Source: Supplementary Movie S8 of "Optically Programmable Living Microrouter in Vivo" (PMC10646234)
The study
The authors use scanning optical tweezers (1064 nm laser) in blood vessels of the tail of living, anaesthetised adult zebrafish. They trap five red blood cells (RBCs), arrange them in a pentagon and rotate each by scanning the beam in a circle. Each RBC's direction and speed can be set separately, and rotation stirs the nearby plasma. The laser is aimed at the RBCs, not at the other cells studied.

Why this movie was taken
To test the five-RBC arrangement with two different blood cells, a platelet and a white blood cell (WBC), in one vessel. It is a single-panel, transmitted white-light greyscale view with no fluorescent marker. Opening labels mark RBCs 1-5, platelet and WBC (lower left), a damaged vessel area (upper left), cell debris (right) and blood flow (arrow to upper right). Dashed circles with arrowheads show rotation direction: red clockwise, blue anticlockwise. Playback is marked X3; no clock or scale bar is visible in the frames supplied. RBCs average about 8.6 µm across.

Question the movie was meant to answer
Where, if anywhere, do the platelet and the WBC go while the five RBCs are rotated?

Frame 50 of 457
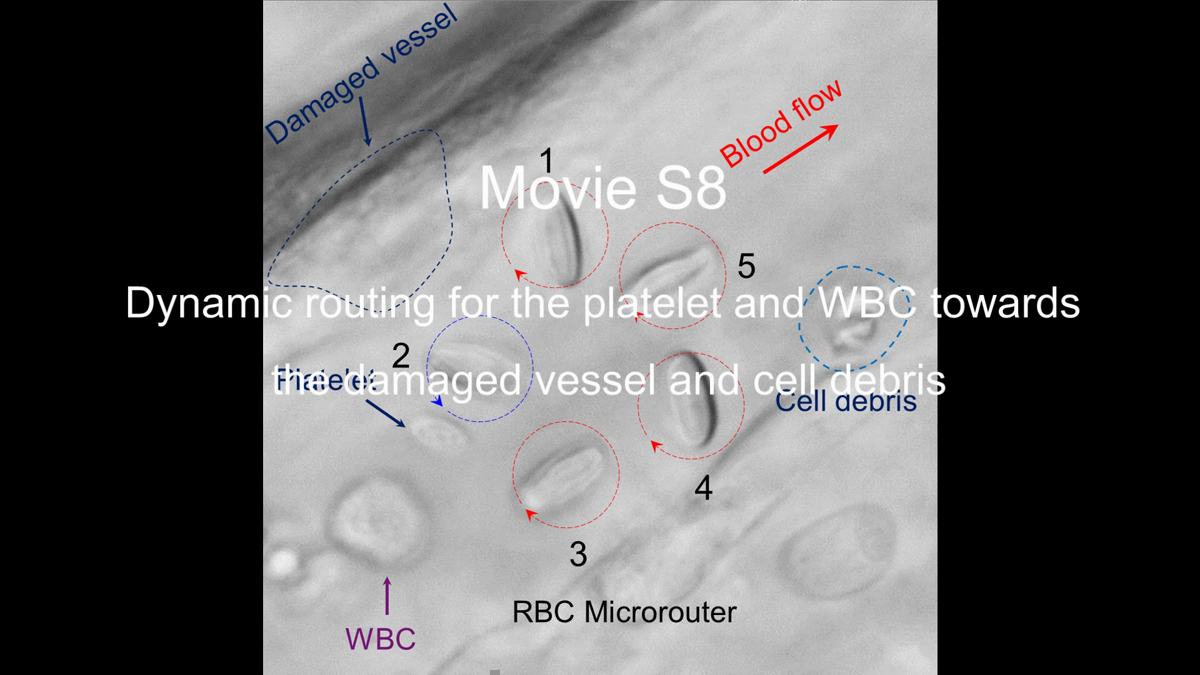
The vessel is a small one in the tail of a living zebrafish, where plasma normally carries nucleated, oval red cells, white cells and thrombocytes, the nucleated fish counterpart of platelets. At injury, thrombocytes adhere to exposed wall and white cells crawl to damage or debris and engulf it. This experiment asks whether transport to those targets can instead be imposed mechanically. At this scale viscosity dominates, so a spinning red cell drags the plasma around it, and several together can set up paths that carry untrapped cells.

Five red cells stand in a pentagon, seen mostly edge-on as narrow ellipses at differing angles; one frame cannot show whether they are already turning. The small oval platelet lies just outside the gap between RBCs 2 and 3, with the larger, round WBC farther upstream. Neither touches its possible destination: the marked wall lies beyond RBCs 1 and 2, and the debris is downstream across the array. The WBC's rounded outline shows no obvious crawling protrusion.

RBC 2 is marked anticlockwise and the others clockwise. Such rotation should draw plasma inward between 2 and 3 and expel it between 1 and 2, toward the damaged wall, so the platelet probably goes first.

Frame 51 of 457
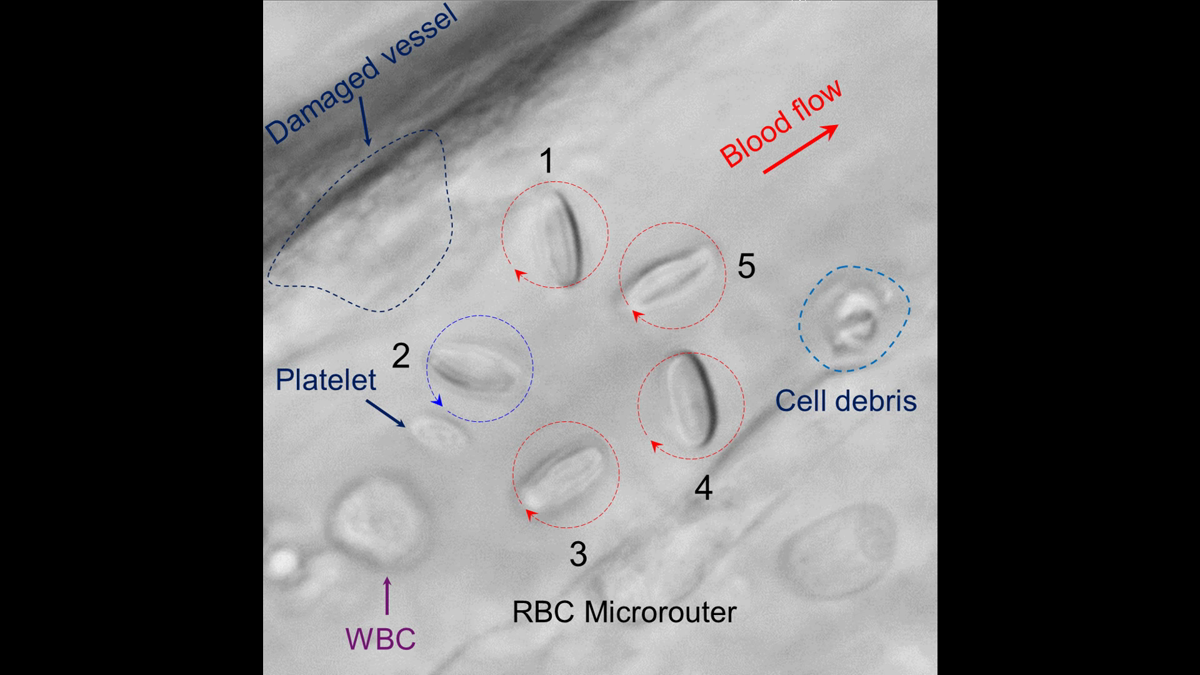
The system has not visibly changed: all five red cells hold the same angles, and neither the platelet nor the WBC has moved. Over so short a step, this cannot separate slow rotation and near-still plasma from an opening image held for labelling, so it is not yet evidence for or against stirring or background flow.

With the debris now unobscured, it appears as an irregular, strongly refracting cluster without the smooth outline of the intact cells, consistent with a broken cell, although transmitted light cannot identify its origin.

The marked rotations also suggest why only one target is served at first. Neighbours turning the same way drive plasma in opposite directions across their shared gap, so 3–4, 4–5 and 5–1 should shear plasma with little net outflow. Reaching the debris would probably require reversing at least one red cell to open an exit on that side.

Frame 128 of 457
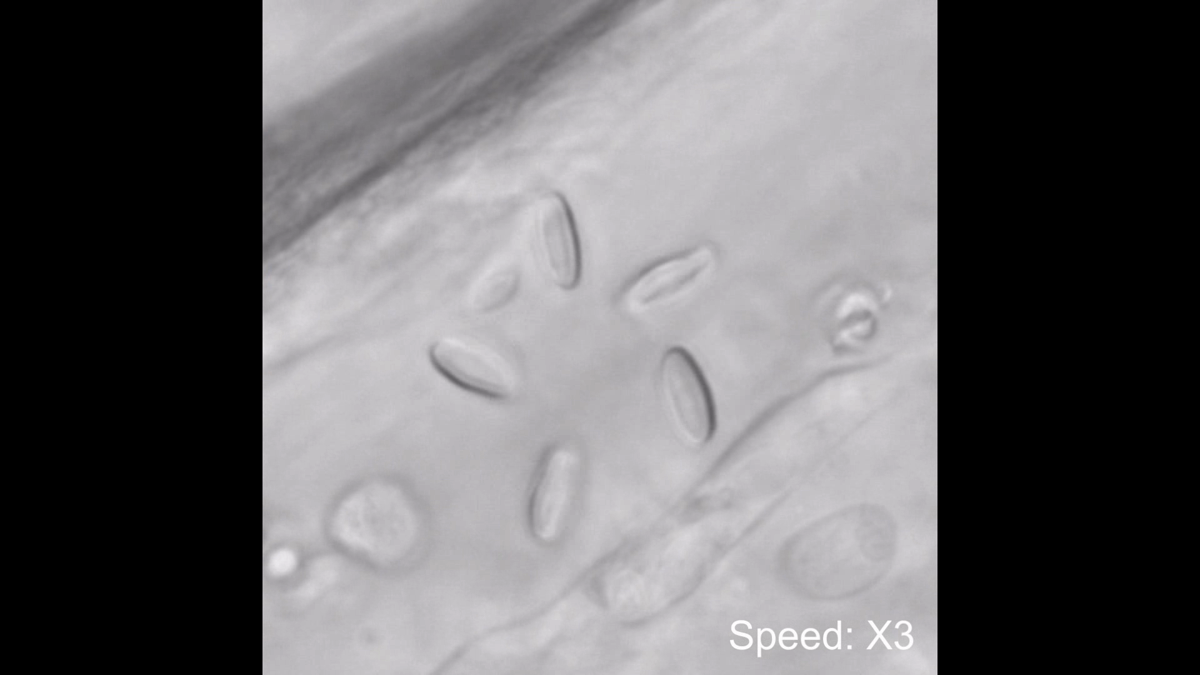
The rotating red cells are now carrying the platelet toward the damaged wall, as the first note predicted. Once turning starts at about frame 99, all five hold their places in the pentagon, each making a half-turn in about 10 frames, RBC 2 against the others. The platelet enters between RBCs 2 and 3 at about frames 108 to 112, while their ends close on it, is carried along the inner side of RBC 2, and leaves through the 1–2 gap at about frames 123 to 127. It now sits on the wall-facing side, still short of the damage. The whole passage takes about one and a half red-cell turns.

Its last steps run roughly across the marked blood flow, so simple downstream drift cannot explain them; viscous drag from the opposed pairs probably does. The platelet touches the ends of 2 and 3 on entry and of 1 and 2 on exit, so direct pushing probably helps. It does not stick to any of them, consistent with an unactivated thrombocyte. RBC 3 pauses at about frames 119 to 124, so the drive is not perfectly even.

The WBC remains upstream, rounded and unmoved, probably because the stirring weakens with distance, though weak attachment to the wall is also possible.

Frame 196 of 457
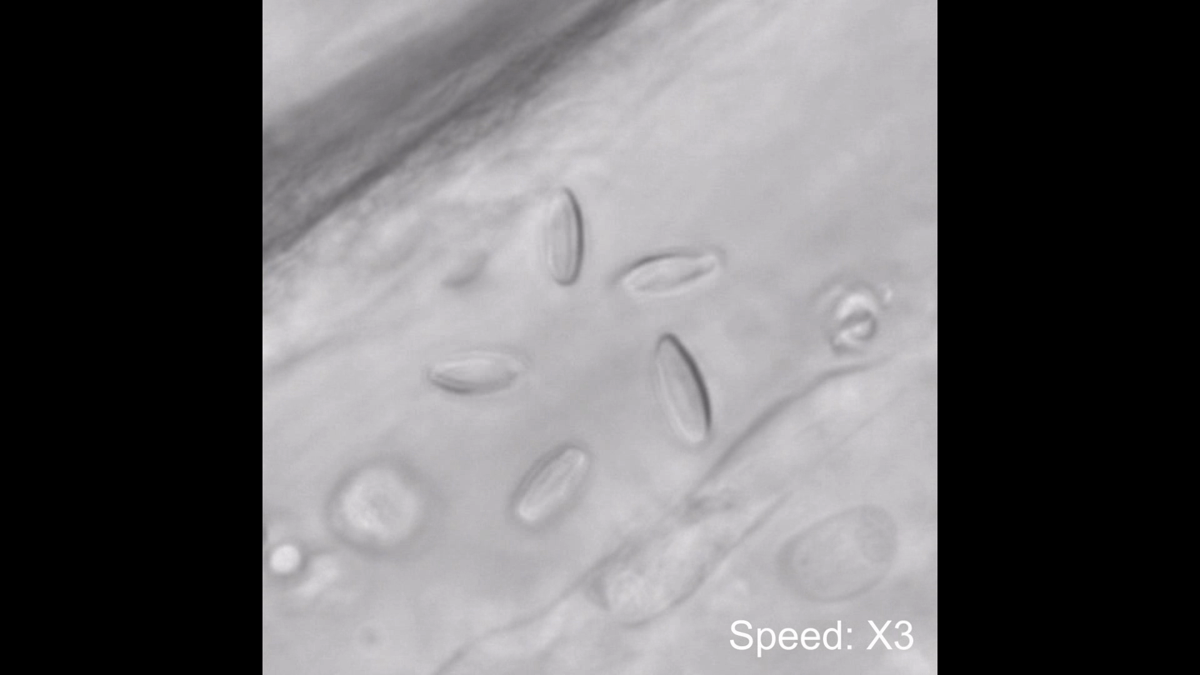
The platelet has been delivered to the edge of the damaged area and has stopped there. It had left the 1–2 gap by about frame 144, crept a further 1.5 µm or so roughly along the wall, and has stayed put since about frame 184, even as RBC 1 sweeps its tip close by. Its centre lies roughly 3 µm outside the marked damage, so it is beside the damaged wall, not clearly on it. Arrest amid moving plasma could mean adhesion; in other work, zebrafish thrombocytes respond to collagen and keep receptors for collagen and von Willebrand factor (PMC3388482). Slow plasma near the wall, beyond reach of the stirring, could hold it just as well. Its darker, narrower profile may mean tilting or a new focal depth, so it is not proof of activation.

RBC 2 still turns anticlockwise and the others clockwise. The ends of RBCs 2 and 3, then 3 and 4, briefly meet, and both RBC 2 and RBC 3 turn unevenly, so stirring is probably pulsed.

The WBC has shifted about 1 µm toward the level of the 2–3 intake, mostly in one short step at about frames 160 to 164, while staying round without visible crawling protrusions. A step followed by rest fits a loosely held cell slipping better than steady drift. RBC 3's near-side flow would carry it this way, although background flow could contribute.

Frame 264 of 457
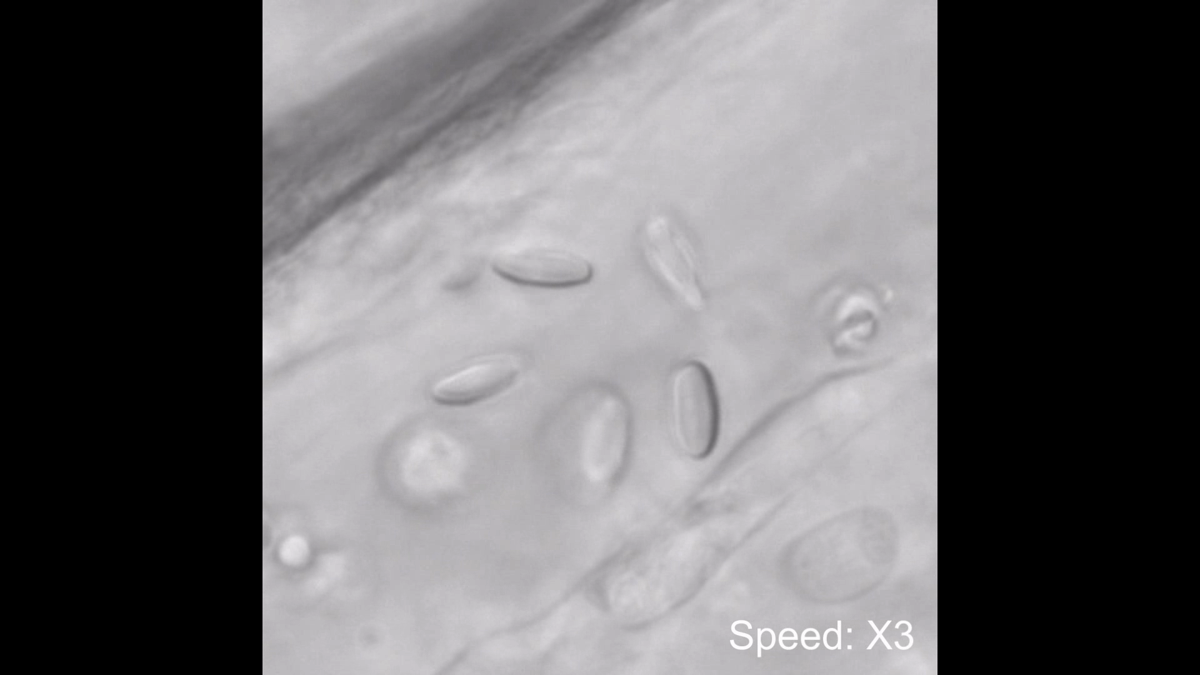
The red cells have been re-geared in two steps, and the stirring now serves the WBC instead of the platelet. RBC 1 reverses at about frame 210 and RBC 5 at about frame 225, so both now turn anticlockwise with RBC 2, while 3 and 4 stay clockwise. Around the second step RBC 4 almost stops from about frame 228 to 238, RBC 1 hesitates, and the ends of 1 and 5 meet at about frames 238 to 241 as RBC 1 tips. With 1 and 2 now matched, their gap should shear plasma and no longer expel it to the wall. The opposed pair 4–5 should instead drive it out toward the debris, fitting the earlier suggestion that reversal was needed.

Only after both reversals does the WBC move. From about frame 244 it advances some 6.5 µm toward the 2–3 intake in about one red-cell turn, then pauses just outside. It stays round without visible protrusions, so viscous transport is likelier than crawling, though background flow may help.

From about frame 247 RBC 3 sits farther inward, turns slowly and looks broader and tilted; the trap may have been moved, or contacts with 2 and 4 may hinder it. The WBC approached during this slow spell, so RBC 3's full speed is not essential for drawing it in.

The platelet holds beside the damaged wall despite RBC 1's reversed, close sweep, so it is either adherent or beyond the reach of that flow.

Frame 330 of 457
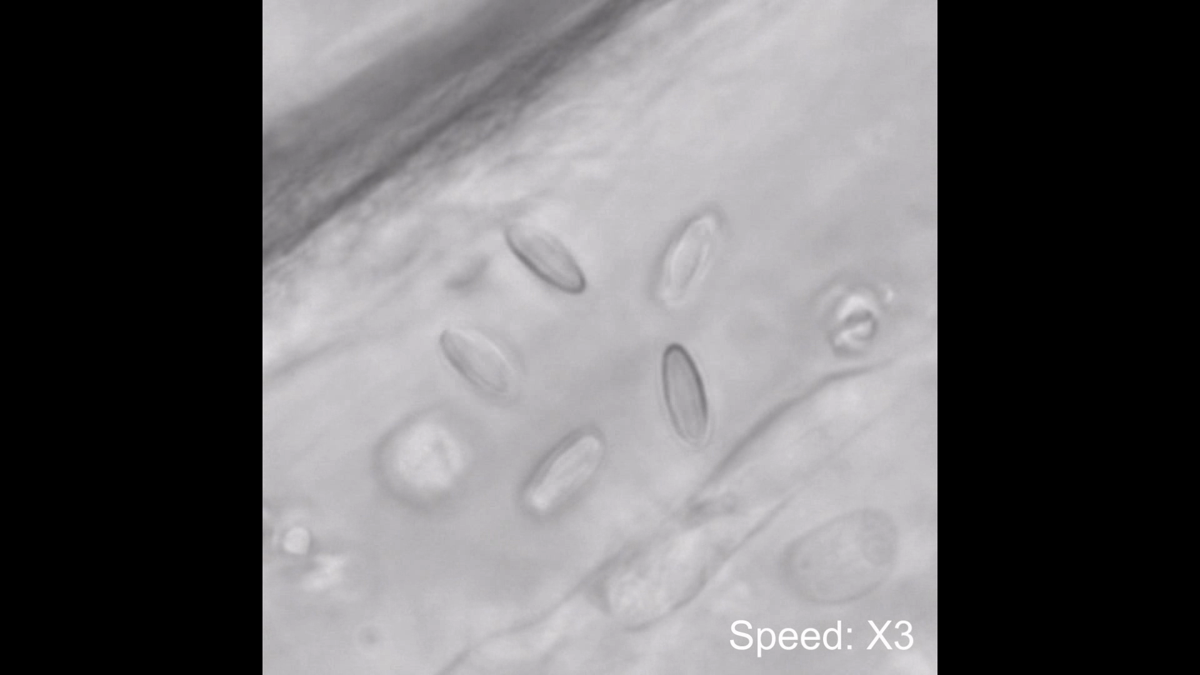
The WBC has been lost from the intake and drawn back to it. Between about frames 268 and 284 it retreats some 6 µm from the 2–3 gap, rests there until about frame 310, then returns by about frame 326 almost to where it started. The gearing is unchanged throughout: 1, 2 and 5 anticlockwise, 3 and 4 clockwise.

The retreat has an upstream component against the marked blood flow, so steady downstream drift cannot explain it. RBC 3 is the likely weak link: it stays tilted and takes until about frame 296 to finish a half-turn begun near frame 247, some five times slower than its neighbours, which should weaken intake. The timing fits only partly, because the WBC still rests for about 14 frames after RBC 3 regains speed. A change in background flow, a brief attachment or stray pull from a moving trap could also explain the stop-and-go motion.

Back at the entrance, the WBC faces a tight passage. It is about four-fifths as wide as a red cell is long, and the ends of 2 and 3 meet across the gap during turns, which may hinder entry compared with the smaller platelet.

The round trip argues against lasting wall attachment, and the cell remains round without visible protrusions. RBC 3 now sits farther out and less tilted, perhaps after trap repositioning, but still slows around contact with 4. The platelet holds beside the damaged wall; the debris has received no cell.

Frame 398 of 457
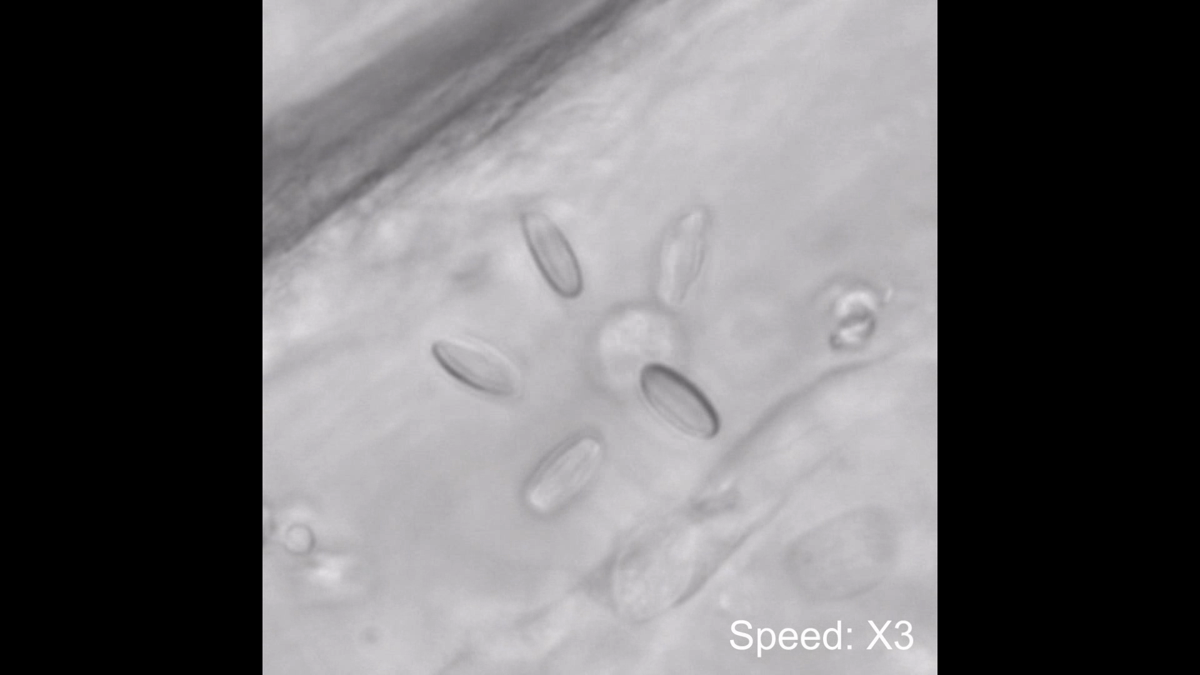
The WBC has squeezed through the intake and entered the pentagon, where it is now being carried toward the debris-side gap between RBCs 4 and 5. It edges forward until about frame 350, is touched by the ends of both RBC 2 and RBC 3 at about frame 352, slips between them at about frames 360 to 366, and is clear inside by about frame 374. RBC 2 stops turning briefly as the WBC passes, and RBC 3 tilts and slows. Size therefore delays entry without preventing it, and the red cells probably push the WBC directly as well as dragging it through plasma, unless they overlap at different depths.

The gearing is unchanged, with 1, 2 and 5 anticlockwise against 3 and 4. Once inside, the WBC moves steadily from centre toward the predicted exit, about 7 µm in the last full turn. Because this is also roughly downstream, background flow may help. RBC 3 stays close to the WBC until about frame 390, and RBC 4's tip overlaps it from about frame 394 and hesitates there, so contact may again add to viscous drag.

The WBC stays round without visible protrusions, again favouring passive transport. It has not reached the debris, and the platelet remains beside the damaged wall.

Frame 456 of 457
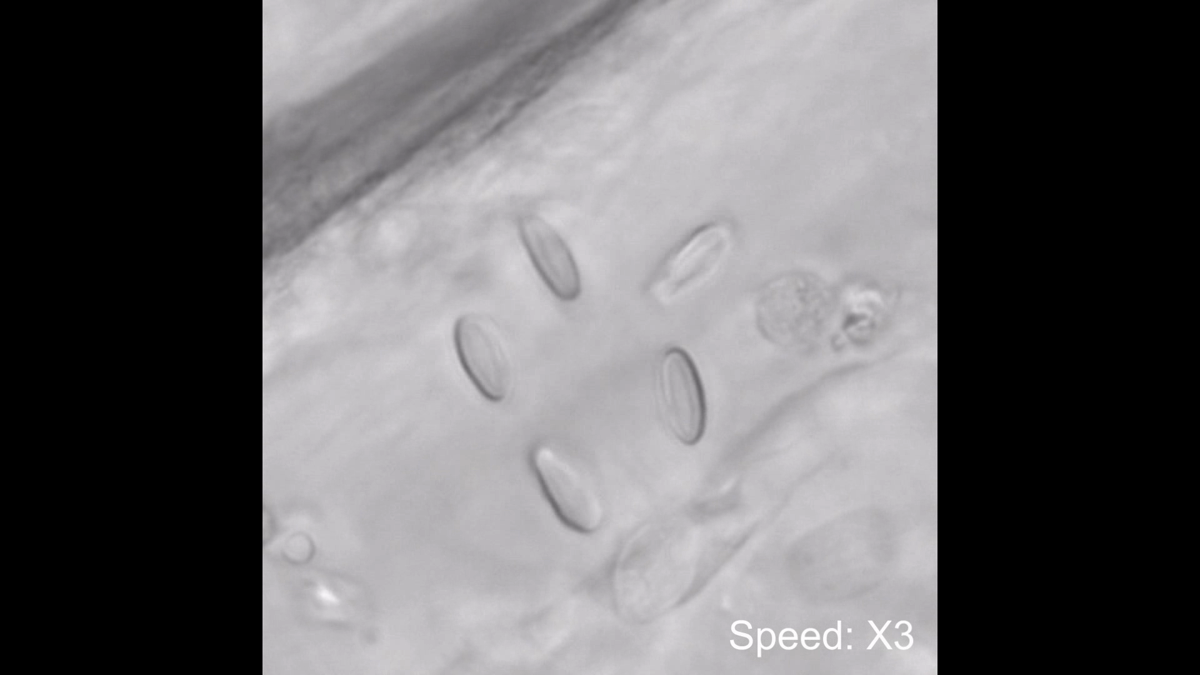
The WBC has reached the debris, completing the second delivery. It passes between RBCs 4 and 5 at about frames 402 to 412, touching the ends or sides of both; RBC 5 stops against it at about frames 404 to 407, so direct pushing probably adds to plasma drag. It then leaves the gap and meets the debris at about frames 424 to 430, about 14 µm from where it was inside the pentagon. The debris hardly moves, so it is probably attached or caught and acts as a stop. The WBC stays within a fraction of a micrometre for the rest of the movie while RBCs 4 and 5 keep turning in opposition, which suggests it is held by contact, early adhesion, or plasma flow too weak to move it on. No engulfment is visible.

The WBC now looks granular because focus shifts at about frames 396 to 404, when the vessel background and platelet change too; this would fit a granulocyte or macrophage, not prove activation. It remains round, again favouring passive transport, with downstream flow a possible helper.

The gears run unevenly. RBC 4 hangs almost still at about frames 416 to 425, after the WBC has left its gap, and RBC 1 makes only about one full turn in the whole interval, rocking back at times; RBC 3 slows at contact with 4. The platelet's faint profile persists near the damaged wall, so reversing the gearing has not visibly undone its delivery.

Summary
Red cells turning in viscous plasma act like small gears. An opposed pair draws plasma through its gap, while a matched pair mainly shears it. The labelled opening is a held image; from frame 99 the red cells turn, typically a half-turn every ten frames.

With RBC 2 opposing the rest, the platelet entered between 2 and 3 (about frames 108 to 112), left between 1 and 2 (about 123 to 127) and settled beside the damaged area by about frame 184. RBC 1 then reversed at about frame 210 and RBC 5 at about 225, opening a route out between 4 and 5. The WBC moved only afterwards: it approached the 2–3 gap at about frames 244 to 262, fell back some 6 µm at about 268 to 284, and returned by about 326. It squeezed between 2 and 3 at about 360 to 366, passed between 4 and 5 at about 402 to 412, and met the debris at about 424 to 430. In focus it is about 7 µm across, which may make entry tight. Both cells moved without visible crawling.

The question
The platelet goes to the edge of the damaged vessel area, resting roughly 3 µm outside the marked outline, and the WBC goes to the debris. The movie answers where they go clearly, but why only partly.

The platelet's path cuts across the marked flow and passes through the expected gaps, so rotation is the best explanation. The WBC's overall path runs nearly parallel to the flow, so drift could contribute. However, it barely moved until the re-gearing was complete and once retreated upstream, so steady drift is not enough. In a companion movie (S6) inert microparticles take similar routes through such an array, so no crawling is needed. No period with the red cells stopped is shown here, both cells touch red cells in the gaps, so direct pushing is likely, and each cell was delivered once. Neither clot formation nor engulfment is visible.

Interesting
The platelet stays put from about frame 184 onward, even after RBC 1 reverses beside it. This could be thrombocyte adhesion to injured wall; zebrafish thrombocytes keep receptors for collagen and von Willebrand factor (PMC3388482). But inert particles in the companion movie also come to rest outside the array, so slow plasma could hold it. Confidence in adhesion is low. Labelled thrombocytes (CD41:GFP), delivery to intact wall and a stop-and-release test would separate these.

The WBC rests against the debris while nearby red cells keep turning. This could be first contact before phagocytosis, since macrophages and neutrophils clear such debris (PMC6962235), or simple blockage by a fixed object. Confidence is low, since the movie ends there and the granular look coincides with a focus change. Longer imaging with neutrophil or macrophage reporters and labelled debris would tell.

The WBC moves in steps: it holds still, jumps, retreats and holds again while most red cells keep turning. RBC 3's slow, tilted half-turn (about frames 247 to 296) spans the retreat and may have weakened intake, but it also spans the first approach. Brief attachment, changing background flow or stray trap pull are alternatives. Confidence is low. Tracer beads, a flow record and a record of trap positions would test it.

RBC 4 almost stops at about frames 228 to 238, around the re-gearing, and again at about 416 to 425, just after the WBC leaves its gap. Because the second pause outlasts contact, trap or focus adjustment may explain it better than load from the passing cell. RBC 5's stop at about 404 to 407, with the WBC against it, is a clearer case of loading. Confidence is low to moderate. Tracking trap position and red-cell angle together, with and without a passing cell, would test it.

